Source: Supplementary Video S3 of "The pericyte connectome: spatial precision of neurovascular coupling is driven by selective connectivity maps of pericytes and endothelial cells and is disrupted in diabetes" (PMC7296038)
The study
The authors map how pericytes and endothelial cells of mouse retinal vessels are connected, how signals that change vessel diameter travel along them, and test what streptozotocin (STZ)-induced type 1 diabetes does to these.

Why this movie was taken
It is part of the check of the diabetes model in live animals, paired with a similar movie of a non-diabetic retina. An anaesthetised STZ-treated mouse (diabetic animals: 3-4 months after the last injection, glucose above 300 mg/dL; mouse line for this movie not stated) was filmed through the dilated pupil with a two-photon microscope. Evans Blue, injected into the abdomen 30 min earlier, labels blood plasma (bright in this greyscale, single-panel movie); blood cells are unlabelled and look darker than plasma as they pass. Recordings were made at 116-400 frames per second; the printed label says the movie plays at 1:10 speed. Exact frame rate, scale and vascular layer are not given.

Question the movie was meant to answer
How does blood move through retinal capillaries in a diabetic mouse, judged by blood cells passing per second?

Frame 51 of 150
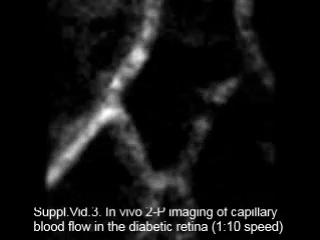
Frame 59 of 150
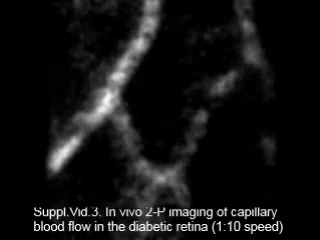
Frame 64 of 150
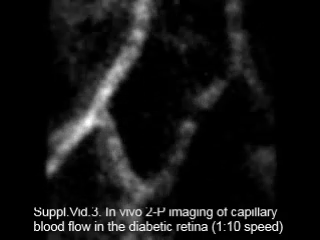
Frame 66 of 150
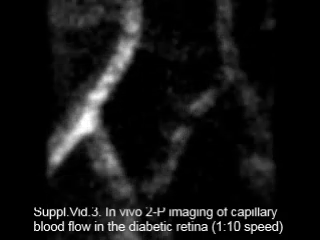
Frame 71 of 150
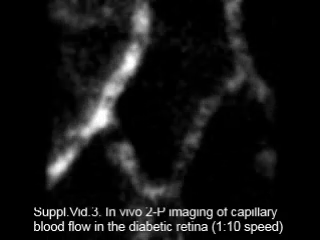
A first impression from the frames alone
The retina makes the same back-and-forth movement twice, about 70-75 frames apart, at a rate that fits a heartbeat. Seen: the network moves one way (51-60), recoils past its resting place (64-68), rebounds (74-77) and settles (81-111). A similar sequence follows: out (119-132), recoil (140-141), rebound (146-149). The small shift at frames 5-6 could be the tail of an earlier cycle. Inference: with 60 distinct images in 150 frames, one cycle is about 28-30 images. At the stated 116-400 images per second, and if none were dropped, that is roughly 4-14 cycles per second. Anaesthetised mice usually breathe more slowly, so a pulse is the better guess. The movie would then hold only about two heartbeats, and the tissue movement itself could serve as a pulse clock for flow. The notes treated each displacement separately and did not see the repeat.

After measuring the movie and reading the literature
Retina jerks regularly, by pulse or by breath
In a half-second film of one diabetic mouse's retina, the tissue makes the same back-and-forth jerk twice, probably about four times a second, which could be heartbeat or breathing, and blood flow in the one capillary that can be followed does not repeat with it.

The observation holds, for one movie. After removing duplicate frames (60 distinct images) and registering the field, the retina makes one waveform twice: a slow shift outward, a fast recoil past rest, a rebound, an undershoot, then rest. The copies are 29 images (72.5 file frames) apart, r 0.93 overall and 0.96 without the opening images. They are not identical: the second recoil is smaller and the cycles differ by about 2 px rms. The opening shift fits a previous cycle best at lag 30, not 29, and lag 24 does nearly as well. Surrogates with the same short-term memory rarely or never repeat this strongly. Lower image rows lead upper rows as a continuous movement sampled by consecutive raster images would, so it is real motion, not editing.

The cause was not tested, because no ECG or breathing trace exists. The time base can be narrowed by inference: Figure 6b's diabetic strips, 17.2 ms apart, look like this movie's right limb and advance about two images per strip. That gives 116 images/s and 241 cycles per minute. Published heart rates under ketamine/xylazine include this value (236, 254, 186-302). Breathing averages 183 but was accepted up to 230, so the reader's premise that breathing is clearly slower is weaker than it looks.

Several measurements go against the pulse-clock idea. Cell speed in the only traceable vessel (1 of 4) does not repeat with the motion (r -0.19), and at the same phase the cell moves about twice as fast in the second cycle. The non-diabetic movie also has large recurring motion, but at 37 images with another peak at 58 and nothing at 29; its inferred 189 per minute suits either source. Published work in anaesthetised mice found retinal displacement at a different frequency and phase from cardiac flow, in 5 of 5 capillaries in one study.

The source paper's passages, Figure 6 and supplementary text that I examined do not report the movement. Such motion is documented elsewhere (PMC8842443, PMC6516827), so little is new. Conclusion: real, recurring, ordinary motion; heartbeat about 48%, breathing about 43%, other about 9%. Simultaneous ECG and breathing with longer recordings would decide. Practical point (inference): the movie holds about half a second, so a blood-cell count taken from it could depend on phase.

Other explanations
Breathing (about 43%): FOR, brief jerk then rest; S2's inferred rate equals the reported K/X mean breathing rate; published eye motion is not locked to cardiac flow. AGAINST, 241/min is above the accepted 180-230 range.
Stage vibration, gasp or twitch (about 7%): FOR, only two cycles, not identical (rms difference 2 px). AGAINST, r 0.96 between them.
Scan jitter, splice or editing (about 2%): AGAINST, row-time lag fits continuous motion in both movies, and the motion is in the original images.
Chance repeat of smooth drift: 0-0.13% in surrogates for S3; weaker in S2 (2%).

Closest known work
Nearest: PMC8842443 (opened, passages): K/X + isoflurane mice, normal and Akita diabetic; 4-5 cardiac cycles/s in capillary RBC velocity; plots global retinal displacement, ascribed to cardiac cycle, respiration and other events, out of phase and at a different frequency from flow in 5 of 5 capillaries. Same: recurring whole-retina motion compared with capillary flow. Differs: 1 s line scans with adaptive optics, Akita rather than STZ. What is left as new: only that this movie contains such motion.
PMC6516827 (opened, passages): the same comparison; heart rate 186-302/min, checked with an oximeter.
PMC10227058 (opened, passages): awake mouse eye motion with peaks at 2 Hz and 9 Hz, ascribed to breathing and heart.
PMC13104790, PMC8884196 (opened, passages): heart rate from retinal OCT pulsation; respiratory motion also noted; axial, nm scale.
PMC10390160, PMC8222234 (opened, passages): heart and breathing rates under K/X.

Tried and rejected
Flow as an independent pulse readout: 1 of 4 vessel paths traceable (peak r 0.73; others 0.15-0.24, aliased); lag-29 r -0.19, so it does not support a pulse clock and cannot exclude a pulse. Dropped images: rejected by row-time lag. Rates near 14 Hz (400 images/s): made unlikely by the by-eye Fig. 6b match. A shared period in both movies: rejected, 29 versus 37 images. No physical scale found; displacement is in pixels.

